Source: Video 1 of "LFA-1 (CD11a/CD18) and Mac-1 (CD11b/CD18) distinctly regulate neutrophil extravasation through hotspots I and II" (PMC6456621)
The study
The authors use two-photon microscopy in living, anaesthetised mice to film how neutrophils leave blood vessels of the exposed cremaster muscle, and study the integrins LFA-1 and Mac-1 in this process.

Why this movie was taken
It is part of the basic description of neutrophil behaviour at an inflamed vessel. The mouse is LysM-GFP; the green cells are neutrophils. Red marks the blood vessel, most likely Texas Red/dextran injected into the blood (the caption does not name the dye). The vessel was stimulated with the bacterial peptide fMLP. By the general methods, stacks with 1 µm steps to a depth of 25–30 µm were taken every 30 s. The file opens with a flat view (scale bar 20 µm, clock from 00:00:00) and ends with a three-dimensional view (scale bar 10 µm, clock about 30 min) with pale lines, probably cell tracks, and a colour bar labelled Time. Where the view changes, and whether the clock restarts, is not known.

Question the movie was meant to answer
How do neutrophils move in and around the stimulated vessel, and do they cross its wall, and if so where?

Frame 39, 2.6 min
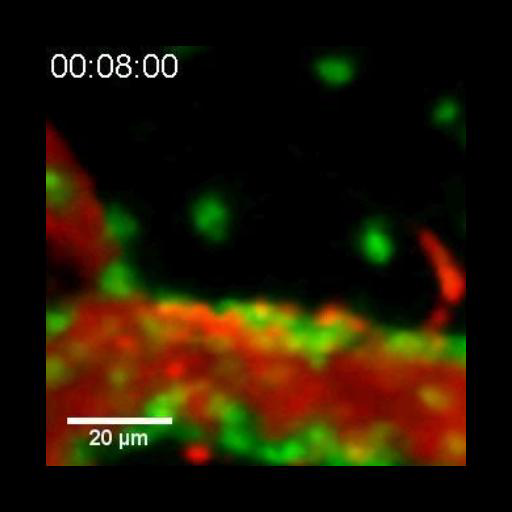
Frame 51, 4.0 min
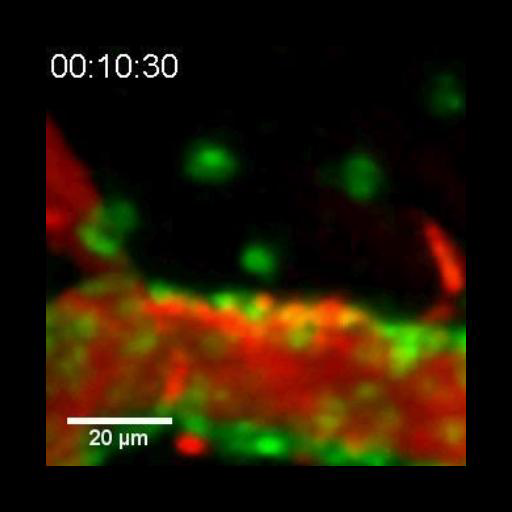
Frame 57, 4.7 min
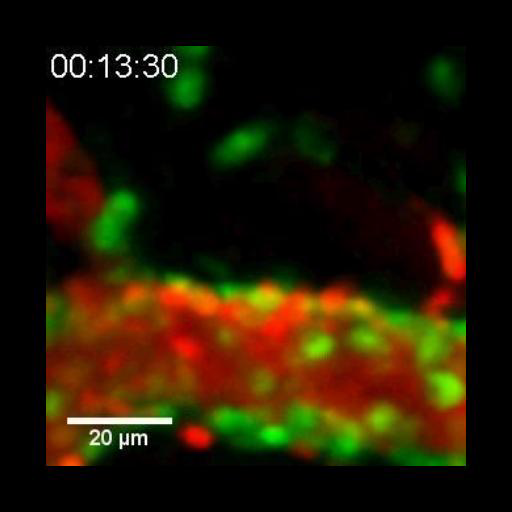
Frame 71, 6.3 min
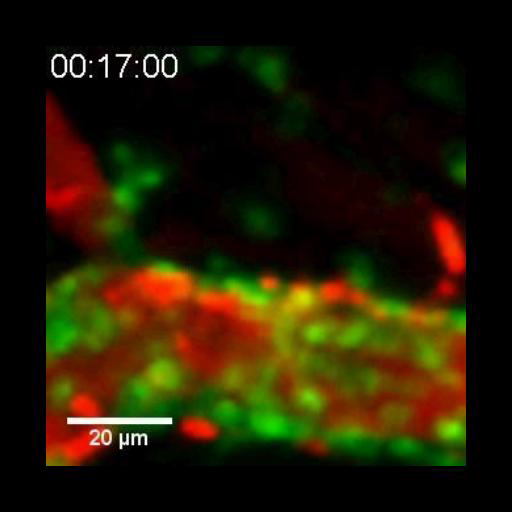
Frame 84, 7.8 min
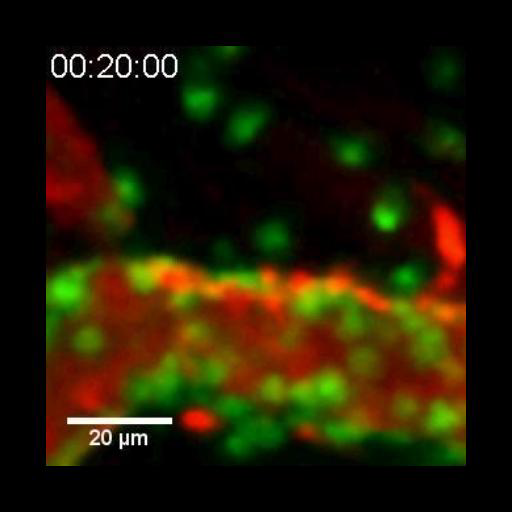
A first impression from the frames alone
A persistent dye-bright bead marks the wall at the shared exit patch. Seen: a small, discrete dye-bright spot sits on the dye edge just beneath cell "1" at 4:00 and cell "2" at 9:30. It is beneath or slightly beside "3" at 15:00 and "4" at 19:30. A spot keeps about this place on the wall, allowing for drift, to about 24:30. The 3D replay also shows one under the track starts at 3:30 and 17:00. The notes reported no leakage plume but did not mention this bead. Inference: it could be plasma held in a dome or pocket around the exit, dye trapped under the basement membrane, an endothelial fold, or a perivascular cell loaded with dextran. Any of these could be a cause or a mark of the hotspot. Caution: similar beads lie along the same edge, including on the strand side, so one may coincide with the exit by chance.

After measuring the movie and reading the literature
A lasting dye bead beside a shared exit
A small dye-bright dot really does sit on the vessel wall within about 1.5 µm of the spot where six neutrophils left one after another, but similar dots line the wall every 5–7 µm and only one of four exits at a second spot was that close to one, so no special link is shown.

Six neutrophils leave this fMLP-stimulated venule one after another through the same patch of wall. The first reader saw a dye-bright bead beneath that patch and asked whether it marks or causes the shared exit. Cause, depth and cell identity cannot be tested in this file.

The bead is real. It is a round spot 2–3 µm across on the outer edge of the dye, followed in 59 of 62 independent time points as it moved with the drifting wall. It is faintly there before the first cell emerges, and at high zoom a darker gap separates it from the lumen dye. The three-dimensional replay shows one under the track starts. Neutrophils beneath it change while it stays, so it is not a passing gap between adherent cells.

Its link to the exit is not shown. In 6 of 6 clean emergences this bead is the nearest, within 1.6 µm, and counted as six independent events that would look unlikely by chance. But all six share one patch, so they are one sample. Beads of similar contrast line this wall every 5–7 µm, others last nearly as long, and one is brighter from the start. Moving the six exits together along the wall, 15–29% of positions do as well. At a second patch only 1 of 4 exits is this close to a bead, and 47–78% of shifts do as well. The same test detects exits planted on the bead (0.5%). With two patches the test is weak, and a real link cannot be excluded.

The bead brightens while the lumen dims, and extravascular dye-bright bodies brighten over the same period. This suits dye held in or around cells of the wall, as do the dextran-bright bodies along venules in Videos 2 and 5. That is inference: focus may have drifted, the display is near saturation, and the marginal plasma is as bright as the beads, so a stable fold or pocket of plasma remains a serious rival. Dye trapped by the exits is less likely: the bead precedes the first exit, does not brighten in step with exits, and no plume is centred on it. No other opened movie could test repetition fairly.

The paper shows the beads in Fig. 1a without remark. Labelled mast cells are known to lie near most such hotspots in this tissue, and repeated leakage at one venule site is reported. The finding is a true but probably ordinary feature of a dextran-labelled wall.

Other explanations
1. Plasma in a fold, scallop or pocket between neutrophils (0.3). For: marginal lumen dye is as bright, spacing is about one neutrophil, and bead B's step at about 10 min coincides with bright lumen edge moving behind it. Against: A keeps its place and disc shape for 30 min while the cells beneath change. Not excluded.
2. Dye trapped under the basement membrane or in a dome at the exit, a true mark (0.07). For: 6 of 6 clean exits within 1.6 µm of A; A brightens over the sequence. Against: A precedes exit 1; B–D persist without these exits; brightness does not step at exits; no dye plume centred on A at the 13 times mapped; 1 of 4 at the second patch.
3. A bead-associated cell guides the neutrophils (0.06). For: mast cells do so in this tissue (PMC9672103). Against: no label, no excess over rigid shift.
4. Green bleed-through, compression or noise (<0.03). Against: offset red and green peaks, 59 of 62 time points.

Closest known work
PMC9672103 (passages opened), nearest: in mouse cremaster about 70% of neutrophil exit hotspots lie <10 µm from perivascular mast cells. Same: exits grouped near something at the wall. Different: labelled cells, TNF, no dextran bead.
PMC5976979 (passages opened): same mouse line, fMLP and Texas Red-dextran; repeated leakage from one venule site, seen as spreading outflow, not a stable bead.
PMC9827561 (search opening only): endothelial hotspots limit leakage; fits the absence of a plume.
PMC6303217 and PMC3608600 (search openings only): venular-wall and pericyte-layer steps of diapedesis.
PMC6456621 (source, opened): the hotspot itself.
Left as new: only that a 2–3 µm dextran-bright bead persists about 1 µm from one hotspot; I found no such description in my searches.

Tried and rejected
Phase-correlation drift was pinned by the static frame and discarded; drift was read from bead tracks. The tracker in a check merged beads C/D and Z/Y early; a check relinks from detected peaks, and only A, B and C values are used. The first shift test gave 63–76%, but it used mis-windowed positions for cells 1 and 3 (another green patch); redone on clean frames in a check, which lowered it to 15–29%. Because emergence frames were chosen by eye, positions carry several px of error. Restricting to the brightest beads (DoG >50) left some exits without A as a candidate (observed 23.8 px or 15.3 px) and is uninformative. Leakage was mapped 25–60 px outside the wall every 2.5 min: late diffuse rise, no plume at A; the one high reading near A, at 15.0 min, is the white annotation. Bead depth cannot be measured in a rendered movie.

